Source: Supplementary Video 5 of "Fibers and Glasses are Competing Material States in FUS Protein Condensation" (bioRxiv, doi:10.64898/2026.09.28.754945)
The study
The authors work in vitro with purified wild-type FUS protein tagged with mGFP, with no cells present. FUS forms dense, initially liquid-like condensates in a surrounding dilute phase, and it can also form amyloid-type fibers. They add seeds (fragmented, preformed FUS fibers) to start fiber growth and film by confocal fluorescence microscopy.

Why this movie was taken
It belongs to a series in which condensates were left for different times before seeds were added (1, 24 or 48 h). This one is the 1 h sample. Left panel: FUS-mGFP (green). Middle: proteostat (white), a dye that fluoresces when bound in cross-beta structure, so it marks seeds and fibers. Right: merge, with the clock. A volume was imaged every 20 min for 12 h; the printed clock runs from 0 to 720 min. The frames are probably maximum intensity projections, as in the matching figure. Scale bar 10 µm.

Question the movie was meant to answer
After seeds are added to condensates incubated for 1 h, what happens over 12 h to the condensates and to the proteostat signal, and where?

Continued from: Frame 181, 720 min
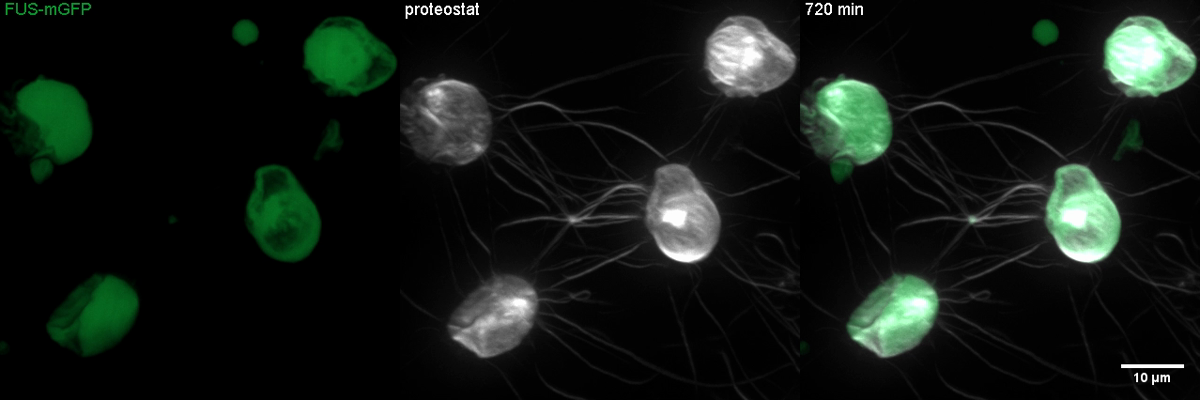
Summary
FUS moves between a liquid dense phase, a dilute phase and cross-beta fibers, and seeds bypass the slow start of fiber formation. At 0 min, round condensates predominate and proteostat marks only a few sites. By 20-60 min, proteostat-positive networks spread inside seeded condensates while these fuse and round up, so the dense phase is still liquid; the first strands already protrude into the dilute phase. From about 100 min, fiber-rich parts keep their outlines while fiber-poor lobes still flow. Strands lengthen, one at roughly 4 µm per hour, and from 180 to 620 min they form a network between condensates. Isolated condensates shrink from the start and faster after about 300 min, probably because dissolving FUS replenishes a dilute phase drained by fibers. The upper unseeded one falls from about 9 µm to 4 µm, losing roughly 90% of its volume while remaining proteostat-negative. Fiber-bearing condensates lose liquid from about 300 min, with one flank briefly refilled by fusion at 380 min, and the central and upper ones hollow at 660-720 min, leaving fiber-supported shells. Substantial dense FUS remains at 12 h.

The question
Seeded condensates fuse, fill with fibers, stiffen and partly empty, while unseeded ones shrink or merge. Proteostat signal starts at seed clumps, spreads through the dense phase and along its boundaries (0, 60 min), extends outward (60, 280 min) and links condensates (180, 620, 720 min). The movie answers the descriptive question clearly for this field. It answers only partly where fibers start and what feeds them: projections cannot separate surface from interior, seeds and new fibers share one dye, fusion and drift also change condensate size, and the imaged volume seems to shift at 640 min. Ripening alone is unlikely, since no large condensate grows except by fusion, but the movie contains no seed-free control. In the companion 24 and 48 h movies, isolated condensates keep roughly 30% of their volume after 12 h, against under 10% for the upper one here; age may slow release, but seed loads differ between fields.

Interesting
1. Draining leaves sharp fronts and rimmed cavities instead of uniform dimming, and fresh liquid can refill a drained flank. Liquid FUS may be wicked into denser mesh while a stiff shell resists collapse. I am confident of hollowing, but unsure of the mechanism. Unprojected stacks, an inert dilute-phase tracer and FRAP of rim and core would test it.

2. Fibers follow condensate boundaries, and lobes keep a waist for hours. Interfaces may bend fibers or favor their growth, as they promote fibril formation in hnRNPA1 condensates [PMC10533390], and the network may oppose surface tension. Arrested relaxation is fairly secure; interfacial growth is a guess. Tracking single fiber tips in 3D and micropipette aspiration of lobes would help.

3. The upper unseeded condensate loses most of its volume without detectable proteostat. High FUS concentration alone may therefore rarely start fibers, and the droplet may act as a remote reservoir. In another movie of the study, a bleached mark on a fiber stays at a fixed distance from its condensate while the far tip lengthens, so that fiber grows from the dilute phase. Shrinkage here is clear, but its destination is inferred. Photoconverting FUS in one unseeded droplet could show whether it reaches distant fibers; seed-free controls would measure ripening.

